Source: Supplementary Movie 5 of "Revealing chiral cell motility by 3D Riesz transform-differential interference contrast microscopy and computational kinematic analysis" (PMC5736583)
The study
The authors convert ordinary differential interference contrast (DIC) images into shadow-free intensity images with a Riesz transform (RT-DIC), so that unstained, light-sensitive cells can be filmed in 3D. They then compute shape and motion at every voxel, in mouse neurons and in Dictyostelium.

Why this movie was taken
It shows the motion analysis applied to one growth cone (cell #2), the motile tip of a growing neurite, which bears needle-like filopodia. The neuron is an unlabelled hippocampal neuron from an embryonic day 15 ICR mouse, cultured in 3D collagen gel; collagen fibres can also appear in DIC. The growth cone extends toward the objective. Single panel, 3D rendering, top view. Green: RT-DIC intensity (structure, not a fluorescent label). Blue: velocity magnitude calculated by optical flow (speed, not direction). Stacks with 250 nm steps were taken every 1 s; the printed clock runs from 0 to 5 min 10 s. Played at 30× speed. Scale bar 2 µm. The coloured bar at lower right marks time.

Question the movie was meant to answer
How do the parts of a growth cone move in 3D over time, and how is speed distributed over the structure?

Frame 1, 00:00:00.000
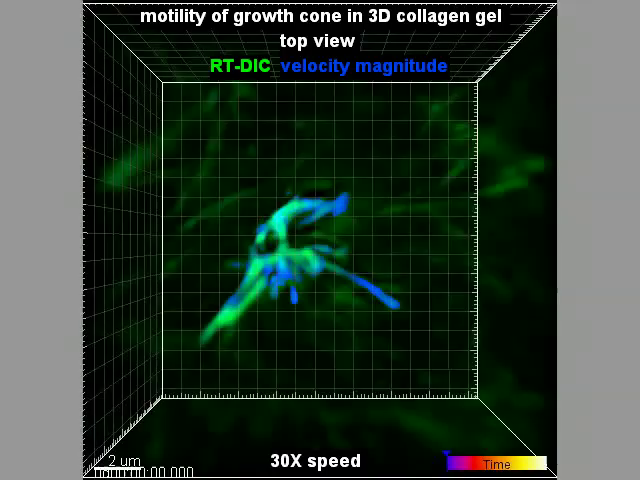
The growth cone steers a neurite by probing its surroundings with filopodia, thin membrane fingers cored by bundled actin. From other work, a filopodium lengthens when actin polymerisation at its tip outpaces the myosin-assisted rearward flow of actin, and shortens when flow or disassembly wins. Adhesion to the matrix can resist that flow, turning it into traction and letting microtubules advance from behind. In a collagen gel these fingers can search in every direction, and this cone grows toward the objective, so we look at it roughly tip-on. The movie asks which parts move, and how fast.

At the start the cone is already exploring. Its dense core splits into thick arms around a small gap, with one long, straight filopodium, a curved arm ending in a broadened tip, and a cluster of short protrusions between the long filopodium and a thick tapering process, which may be the neurite shaft or another branch. Velocity signal is strongest along the distal long filopodium, at the curved arm's tip and in the short protrusions, while much of the core and thick process is slower. Speed alone cannot separate extension, retraction and sideways sweeping. Faint surrounding strands, probably collagen, show no obvious velocity signal, so the motion appears to belong to the cell.

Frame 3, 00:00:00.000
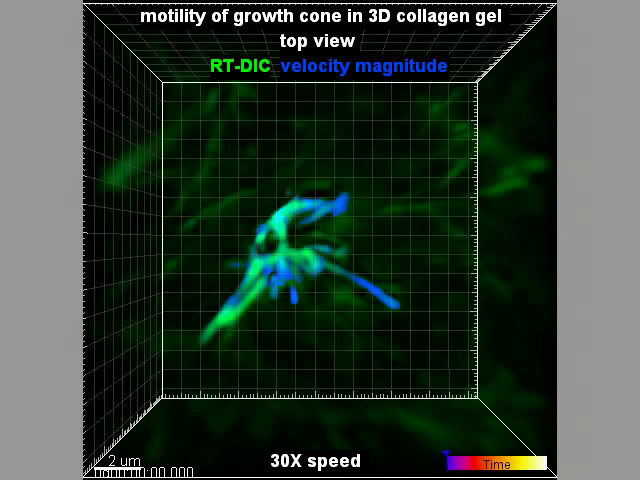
The growth cone has not visibly changed, because the clock still reads zero and both frames show the same moment. The unchanged filopodia therefore do not mean that the cone has paused.

The speed pattern at this moment does offer a clue about the long filopodium. Its velocity signal is weak near the base and strong along the whole distal shaft, not just at the tip. A stiff actin bundle pivoting at its root would move this way, with speed rising toward the free end. Simple tip growth or shortening should instead concentrate the signal at the tip, since optical flow barely detects sliding along a smooth, uniform rod. The filopodium is therefore probably swinging sideways or in depth, perhaps driven by actomyosin forces at its base, though bending or whole-shaft movement remain possible. Later positions of the tip and base will test this.

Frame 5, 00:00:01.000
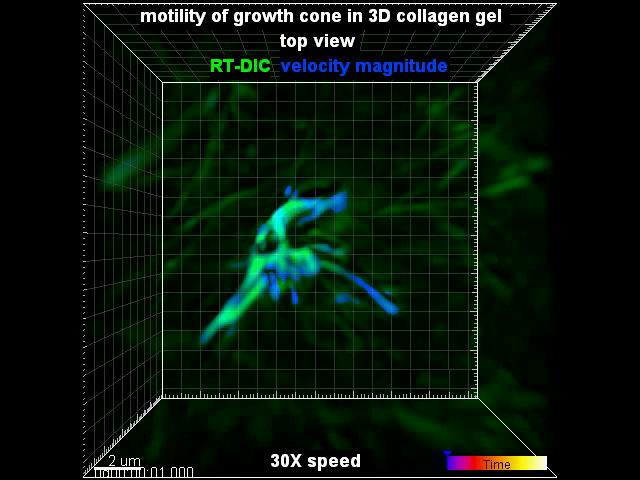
The long filopodium is probably swinging on a nearly fixed root, as suspected. In one second its tip has shifted slightly toward the thick process, by a few tenths of a micrometre at most, while its base stays put and its length is about the same. The proximal shaft remains slow and the fast distal part now meets it at a slight angle, so the shaft seems to flex partway along rather than pivot rigidly at its root. Actin bundles can bend under uneven pull or drag, though one small step cannot identify the force, and movement in depth would also alter the outline.

The short protrusions change shape, and a tiny one beside the curved arm becomes clearer with strong velocity signal; it may be emerging or just moving into better contrast. The dense core holds its form. One surrounding strand now carries faint velocity signal, so motion is not strictly confined to the cell, but this could be gel movement or noise.

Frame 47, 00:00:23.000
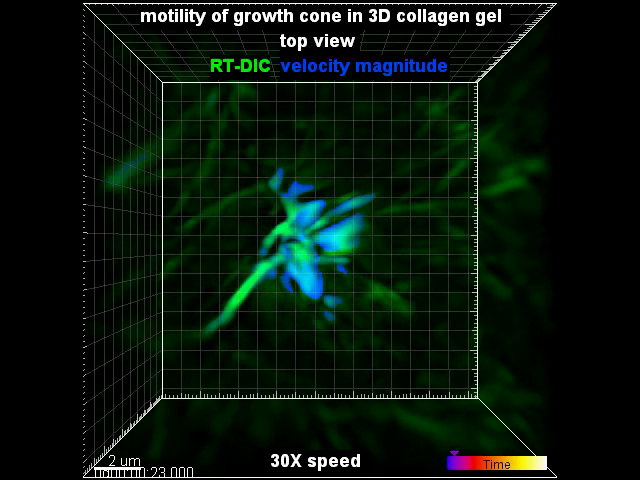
The growth cone is shifting its activity from slender fingers to broad protrusions. The short protrusions between the long filopodium and the thick process lengthen into fingers, then give way to a wide lobe. A second fast-moving, paddle-like protrusion fills the space beside the curved arm, whose end has become slender. These are probably lamellipodium-like veils, built from branched actin, although fingers tilting toward us could look similar. The tiny protrusion beside the curved arm was genuinely emerging: it lengthened within seconds and persisted.

The long filopodium fades almost in place, leaving a faint distal trace. Its tip never draws steadily inward, so movement in depth or thinning fits better than simple retraction. The sustained sideways swing I proposed is not supported; brief wobbling is more likely.

The thick process shows a short burst of motion in its outer part, then becomes slower and narrower with its end nearly fixed. It may be straightening under tension or redistributing cytoplasm, but speed alone cannot tell which.

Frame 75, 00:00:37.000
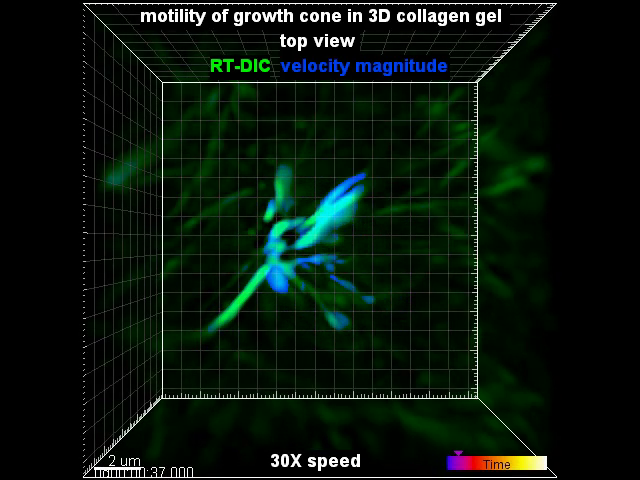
The growth cone is dismantling its broad protrusions and becoming slender again. The lobe beside the thick process narrows steadily and withdraws to a stub at the core, while a thin stalk ending in a swollen, mobile tip persists beyond it. The lobe's actin network was probably cleared by disassembly and rearward flow, with a bundled filopodium surviving.

The paddle follows later. It stays broad for several seconds, then narrows within a few seconds into a spear beside the neighbouring slender finger, and both swing away from the long filopodium. Strong velocity signal throughout the spear suggests that the whole sheet is moving. It may be folding or gathering into bundles, although a flat sheet turning edge-on would look similar.

The long filopodium's distal part reappears, moves fast, then thins again. This supports movement through depth over full retraction. The thick process remains slow with its end nearly fixed, so remodelling is concentrated in the other protrusions and around the core, where a gap opens.

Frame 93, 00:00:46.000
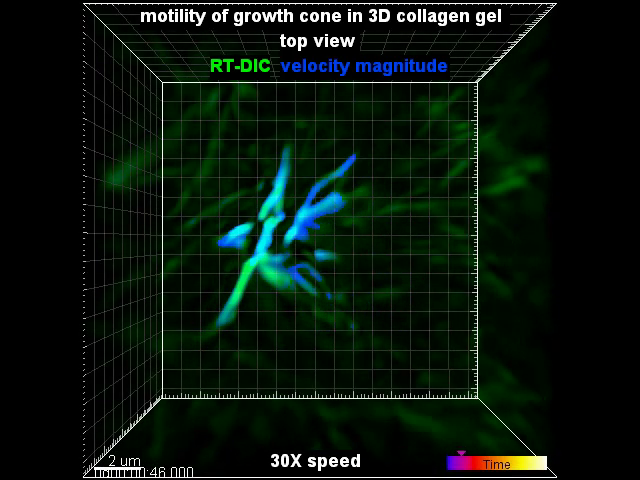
The growth cone is splitting one broad protrusion into fingers while starting a new one on its opposite side. The spear briefly widens again, so its earlier narrowing was probably partly a sheet turning edge-on. It then separates into about three fingers and, by 46 s, into a long slender finger and a shorter, jagged one. Bundled actin ribs probably remain as the web between them withdraws, though fingers shifting in depth could contribute.

Across the core, a small protrusion appears at about 40 s and pushes outward, with high velocity at its leading end. Its link to the core is probably out of view or too thin to resolve. The long filopodium and swollen-tipped stalk meanwhile break up and fade, while the stub spreads into a fan and then thins.

Late in the interval the core's loop becomes a fast-moving bar, and the thick process's inner end shifts toward the new protrusion. Its outer end also moves inward slightly, so it is less fixed than I suggested. Unequal pull among protrusions could do this, but force is not measured.

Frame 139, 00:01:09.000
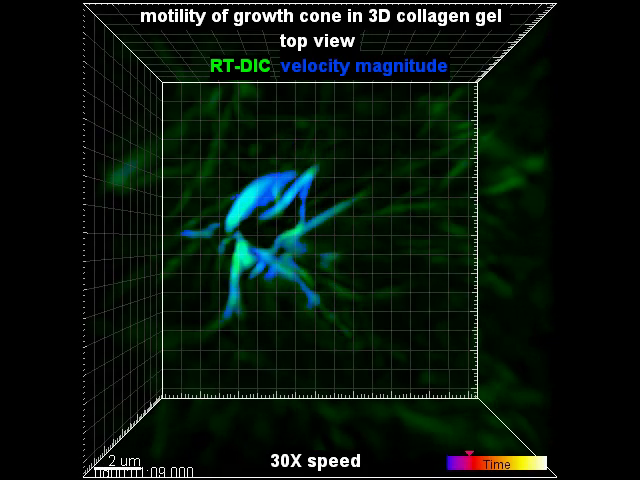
The growth cone repeats its sheet-to-finger cycle, this time on the curved arm. The arm broadens into a leaf-like veil that peaks near 58 s, probably by branched-actin assembly beside its bundle, although a tilting sheet would also look wider. By 62 s the veil's outer margin is slow while the part beside the straight rib moves fast. It then splits, leaving an arched band and a separate rod by 1:09. Local loss or folding of the web could explain this.

The new protrusion opposite advances about 1.5–2 µm until roughly 1:02, as its link to the core becomes visible, supporting a cellular origin. It then thins and fades with its tip almost in place, so it is not simply pulled back.

The jagged finger breaks up. A straight filopodium appears nearby at 1:02 and holds its tip position, perhaps stabilised by adhesion. The thick process shortens slightly, then gains speed and a forked end, so it now looks more like an active branch than the neurite shaft.

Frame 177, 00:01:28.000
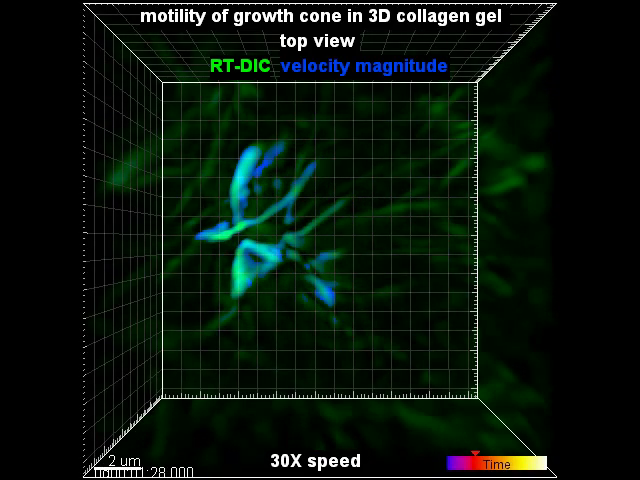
The growth cone is redistributing its structure: two arms merge into one strut as a third shortens. The protrusion opposite pulls in slightly, then thickens from about 1:12 and joins the rod released from the arched veil, making one strand across the cone by about 1:22. Its earlier fading was therefore not a loss of the protrusion; refilling with cytoplasm or actin, or movement through depth, could explain its return.

The arched band slows first, then straightens into an upright finger and swings away from the rod. Its inner margin breaks into small, fast-moving patches, probably the remains of a web being withdrawn, although thin connections may be unresolved.

The thick process loses its forked end by about 1:15 and shortens by roughly 1 µm, while a triangular web spreads at its base and then opens into a loop. Retraction may be returning material there. The nearby cluster of fingers clears, leaving one with a fast, broadened end. The straight filopodium keeps its direction despite a brief speed burst, consistent with, but not proving, anchorage.

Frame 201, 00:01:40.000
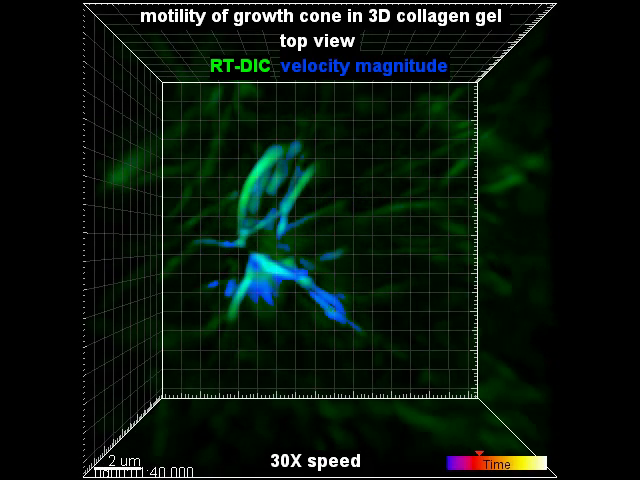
The growth cone rebuilds protrusions on the thick process and beside it while its opposite arms are rearranged. The loop fills by about 1:32 and spreads into a fast-moving veil with a ragged margin at 1:34. The veil then narrows and partly re-expands, leaving a slow rib with a fast web at its side by 1:40. The rib reaches about 1 µm beyond the process's former end, so the earlier shortening was not a lasting withdrawal. A bundle probably stiffens this edge while branched actin turns over in the web, although tilt could contribute.

The neighbouring finger cluster becomes a longer finger, visibly joined to the core and advancing about 1–1.5 µm. Its high speed fits growth plus whole-shaft movement.

The straight filopodium speeds up, loses its distal reach and meets the rod by 1:34, so any anchorage was temporary. The upright finger leans back toward the rod and slows. Patches between them gather into a finger, so they were not simply a web being withdrawn. The strut thins as the rod becomes steeper.

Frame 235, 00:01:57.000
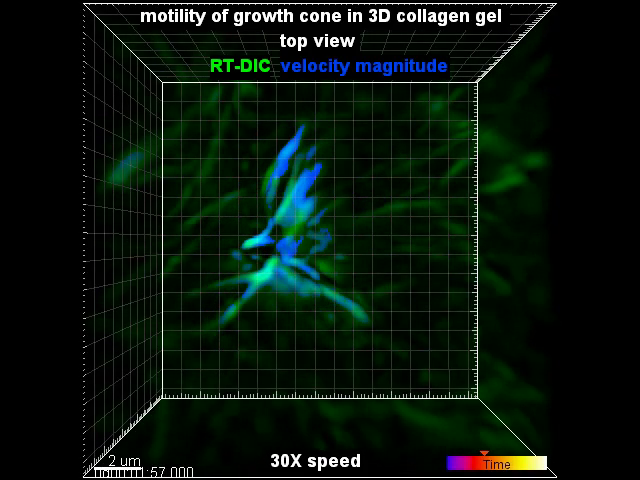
The growth cone is moving its broad, active front from the thick process to the rod on the opposite side. The web beside the process first becomes compact, then loses its free margin and by 1:57 is a narrow band along the neighbouring finger's base, probably cleared by actin disassembly and rearward flow. That finger loses its slender tip by 1:42 and then mostly holds its reach despite a speed burst near 1:52, so its advance has paused. On the process's other side, small patches become a fast finger joined to the core by 1:46, which later thins and slows.

The rod's base thickens and speeds up from 1:46, and by 1:54 the rod has become a ragged, fast sheet. New branched actin or a tilting sheet could explain this. Fast-moving material also spreads between the rod and core, narrowing the gap.

The upright finger fades from its base while its distal part moves toward the rod and outward. Its root has probably thinned or shifted in depth, since the far end persists.

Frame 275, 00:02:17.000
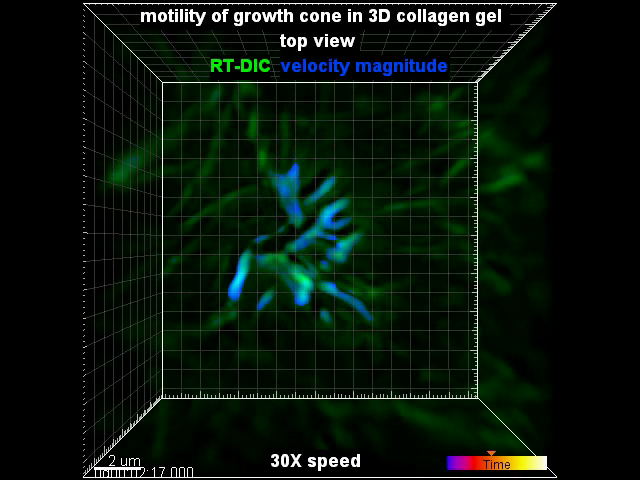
The growth cone collapses its broad sheet into a fan of short fingers and swings a whole arm to a new direction. The upright finger stays separate along the sheet's outer edge. It moves fast until about 2:06 apart from a thin slow margin and a briefly slow tip, almost stops at 2:07, moves fast again at 2:08 as it straightens away from the sheet, then fades to a faint trail, by thinning or a shift in depth. A neighbouring finger merged with the sheet loses its slender tip by 2:09, and the sheet contracts into a blunt, forked column. Beside it, patches gather into short fingers by 2:10, then a spreading, mostly fast array. Actin ribs probably survive as the web clears, with some new tip growth.

The finger on the thick process's other side thickens into a strong arm by 2:05 while the process itself thins to a faint strand. Between 2:16 and 2:17 this arm swings roughly 30° toward the process's position; its tip moves over 1 µm while its root hardly moves. That is direct evidence of pivoting, and too fast for tip growth.

The other neighbouring finger keeps most of its reach while its base separates visibly from a blunt lobe on the core. The column's link to the core also thins.

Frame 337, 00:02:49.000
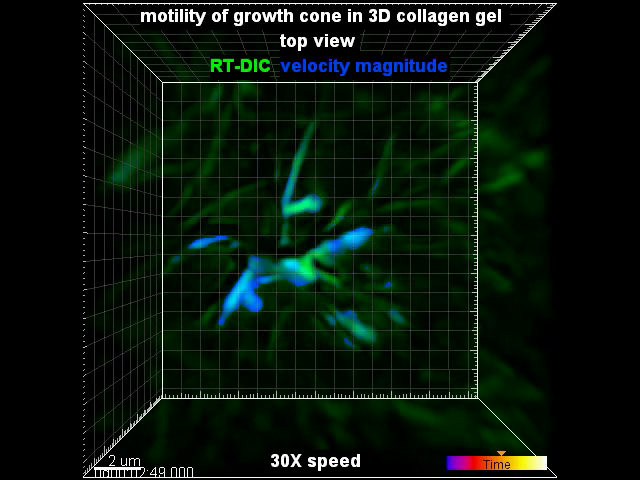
The growth cone turns its contracted column back into probing fingers and gathers the nearby fan into one arm. Two fingers reach about 2 µm farther out by 2:29. One extends from the column; the other lies along the faded trail of the former upright finger, which was therefore probably not lost but hidden by thinning or depth. Such speed suggests unfolding or tilting besides actin growth. Their outer parts come together at about 2:33 and cross at about 2:35; by 2:39 one stays upright while the other lies almost crosswise, at a shared, thinly linked root. The upright finger then slows, and the side arm shortens to a rounded end.

The fan's lower fingers fuse into a fast-edged veil by 2:29. The veil is almost motionless at 2:32, as is a nearby straight finger, while the two upright fingers remain fast, so pausing is local. The veil then narrows into an arm joined to the core. In line with the straight finger, a thin, fast distal strand about 3 µm long appears near 2:44, shifts its angle and fades by 2:49, probably the finger's far end passing briefly into view.

The core's lobe elongates and swings onto the neighbouring finger; by 2:49 only detached-looking patches remain distally. The thick process slows, then appears as two parallel rods at 2:39 that gather into a fast, forked arm.

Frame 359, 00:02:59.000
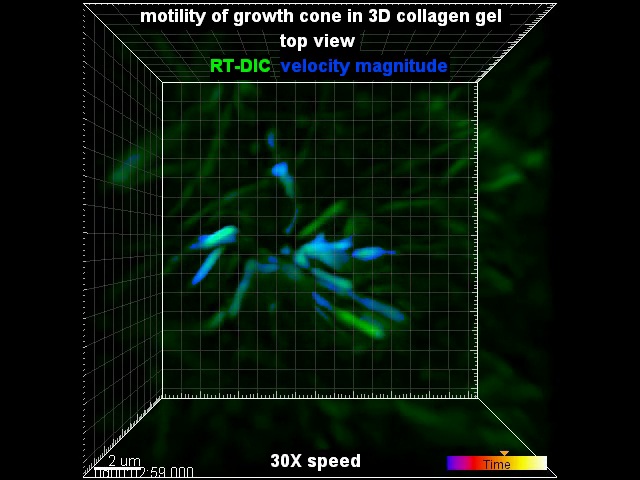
The growth cone is thinning its core while spreading fingers around it. The side arm swings back toward the upright finger from 2:51, supporting a flexible shared root, while the upright finger loses over 1 µm of reach by 2:53. Both move fast and collapse into one forked tip by 2:55, perhaps by zippering of their membranes or actin bundles. The tip then leans away, and a thin tether toward the core shows by 2:59, so its apparent detachment was probably an unresolved link.

The forked arm loses its side branch by 2:53, leaving a slender, slower finger. The fragment beside it lengthens, thickens and swings toward it, then separates into two rods by 2:59. Opposite, the arm's tip advances, then looks detached from 2:55, while its base widens into a ragged web.

Below this arm, a row of fingers becomes clearer, one bright and slow beside faster neighbours. Core material may be flowing into these protrusions, but a shift in depth could also dim the core. The straight finger above the arm, which paused at 2:32, moves again from about 2:52 to 2:55, then is slow, so it stops and starts without leaving its direction.

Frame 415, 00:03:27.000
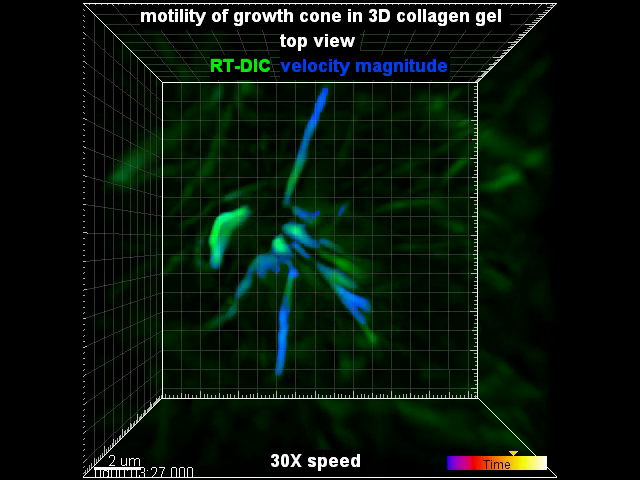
The growth cone sends out two long filopodia while one neighbouring arm condenses into a slow, leaf-like body. The paired rods merge by 3:05, briefly show a branch toward the core, then broaden by 3:14. Membrane and actin have probably gathered or folded there.

The old upright finger fades to small patches by 3:19. The slow straight finger has joined the core by 3:14 and moves; at 3:19 a fast bar lies crosswise at the upright finger's root. At 3:21 a bowed filopodium rises from that root, its distal part still pointing along the old finger's direction, and by 3:22 it is straight, roughly 5 µm long and leaning the other way. These intermediate shapes show a sweep about a nearly fixed root. A companion map of axial velocity in the same cell marks the shaft as extending just then, so sliding or unfolding probably adds to it; actin tip growth alone is usually far slower.

The filopodium between the slender finger and the row of fingers also appears quickly. By 3:27 its tip has swung toward the slender finger while its base hardly moves, further evidence of pivoting. The ragged arm breaks down as the finger row narrows toward a fast, forked end. A bright, slow body forms in the core, so its thinning was not lasting.

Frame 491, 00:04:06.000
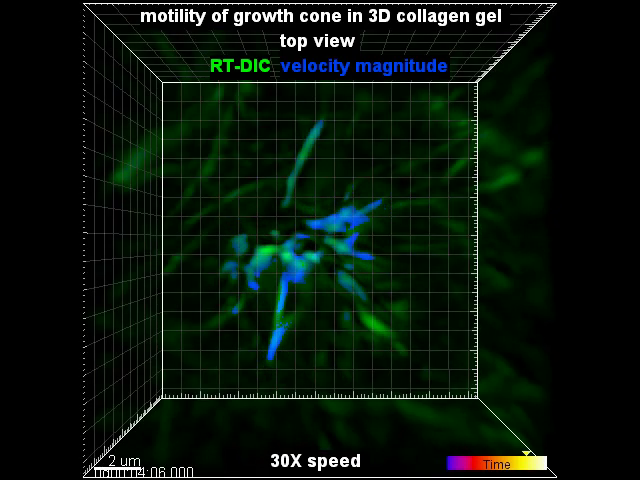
The growth cone shrinks and dims almost everywhere, then rebuilds with its broad activity on the finger-row side. Its bright area falls by more than half between 3:27 and about 3:45 and recovers most of this by 4:06, while the gel strands keep nearly the same brightness. A side view of the same cell shows it low and dim too, so lost focus or tilting of one arm cannot explain it; widespread retraction and thinning is likely, though its cause is not visible.

The slow leaf leads this: by 3:35 it opens into a fast, ribbed sheet, and by 3:41 only an arched strand remains, probably a bundled rib left after the web clears. The long leaning filopodium slows, swings upright at about 3:40, thins and nearly vanishes by 3:46. It reappears upright, is back along its former direction by 3:59 and about 4 µm long by 4:06; swinging through depth explains this better than retraction and regrowth. The opposite filopodium briefly widens near its base, fades and returns, keeping most of its reach.

The core's bright body shrinks as crosswise bars appear, one later thickening into a slow lobe. Opposite, a fast lobe at 3:59 becomes a spiky protrusion by 4:06, its tip over 1 µm farther out. The finger row breaks up, leaving a slow, detached-looking distal patch.

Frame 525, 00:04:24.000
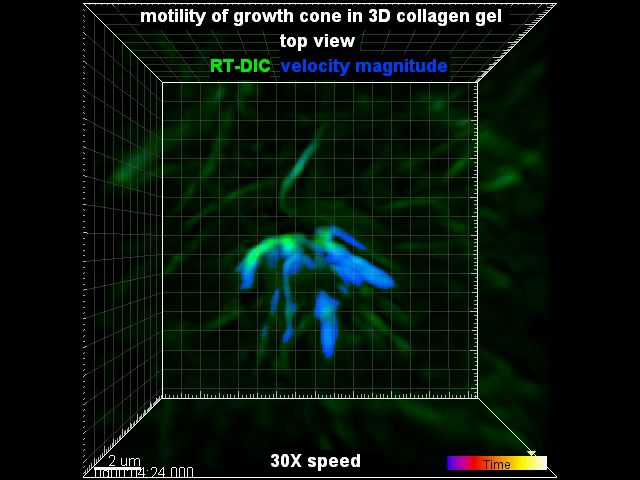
The growth cone gathers scattered protrusions into two large arms, then opens one into a sheet. The spiky protrusion first resolves into a bright knob on the core and a straight finger, whose root vanishes by 4:12 and whose remnant is gone by 4:17, through thinning or a shift in depth. The finger below the knob persists, becomes a strong rod by 4:20 and a broad, fast sheet by 4:24, probably by branched-actin assembly or tilting.

On the other side, patches and the slow lobe form short fingers by 4:15, then one smooth arch at 4:20. It moves fast along its length, then its inner part slows while the tip stays fast, as if the root had settled first.

The filopodium opposite the leaning one widens into a kinked web, sheds a fast patch and splits into thin strands. Beside them a finger nearly 3 µm long appears within four seconds, too fast for tip growth alone. The leaning filopodium stays relatively slow and keeps most of its reach, while the finger row's slow patch fades.

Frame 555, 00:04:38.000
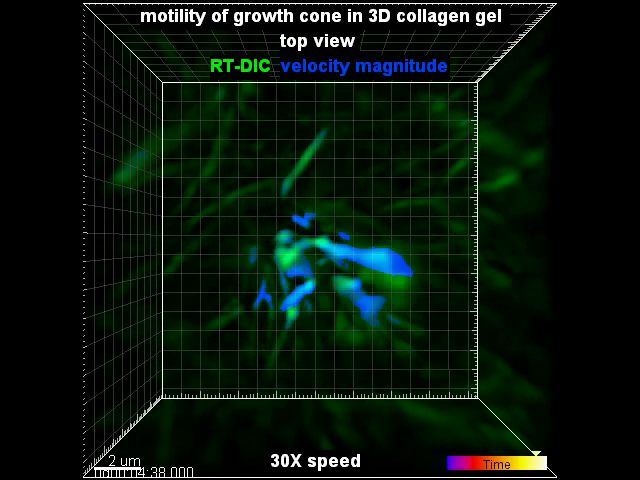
The growth cone takes apart both large arms within seconds, then throws out a new one. The sheet breaks into separate fingers and patches by 4:26 and is mostly short ribs near the core by 4:29, probably as webbing clears between surviving bundles. The arch first flares into a fast, ragged fan, then gathers into a compact body at the core that brightens and slows. Its inner part had therefore not lastingly settled, as I suggested.

The newly appeared long finger slows and leans toward the thin strands. It meets one of them by 4:36 and is a shorter, oblique rod by 4:38.

A faint, broad haze appears beside the core at 4:36. Two seconds later a fast, club-shaped arm roughly 4 µm long lies along its edge, with a second ragged arm below. This is too fast for actin growth alone; an existing protrusion probably swung, unfolded or moved through depth into view. The leaning filopodium keeps its direction and reach and stays mostly slow, so this upheaval hardly disturbs it.

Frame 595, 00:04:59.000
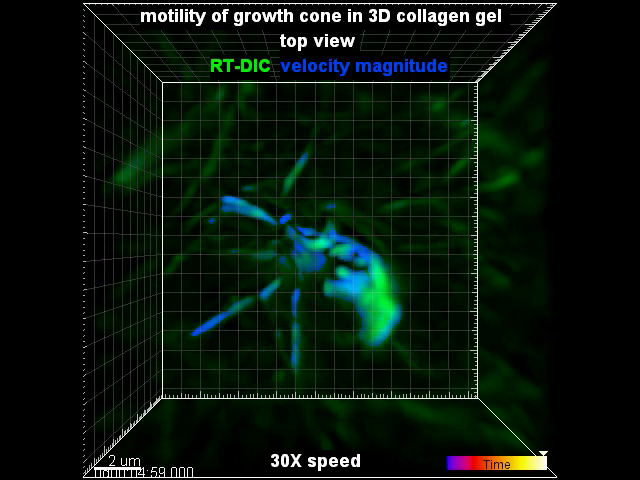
The growth cone concentrates its structure in one large crescent while sending fresh filopodia out of its other side. The club-shaped arm bends toward the ragged arm, and by 4:45 they join around a gap. The crescent's outer rim brightens and slows by 4:52, while its inner parts keep moving. Bundled actin or a folded edge probably holds this rim beside a remodelling web, although speed alone cannot show adhesion. A straight finger beyond its tip appears fast at 4:48, slows, then fades.

Around the dimming core, short fingers spread from 4:48. One becomes a fast filopodium over 3 µm long by 4:56, probably helped by tilting into view; another swells at its end, then becomes a smoother rod. A third flares briefly and fades. The core's compact body thins, and its material may feed the crescent.

The leaning filopodium loses about 1 µm of reach between 4:45 and 4:48, then holds, so it was not as undisturbed as I suggested.

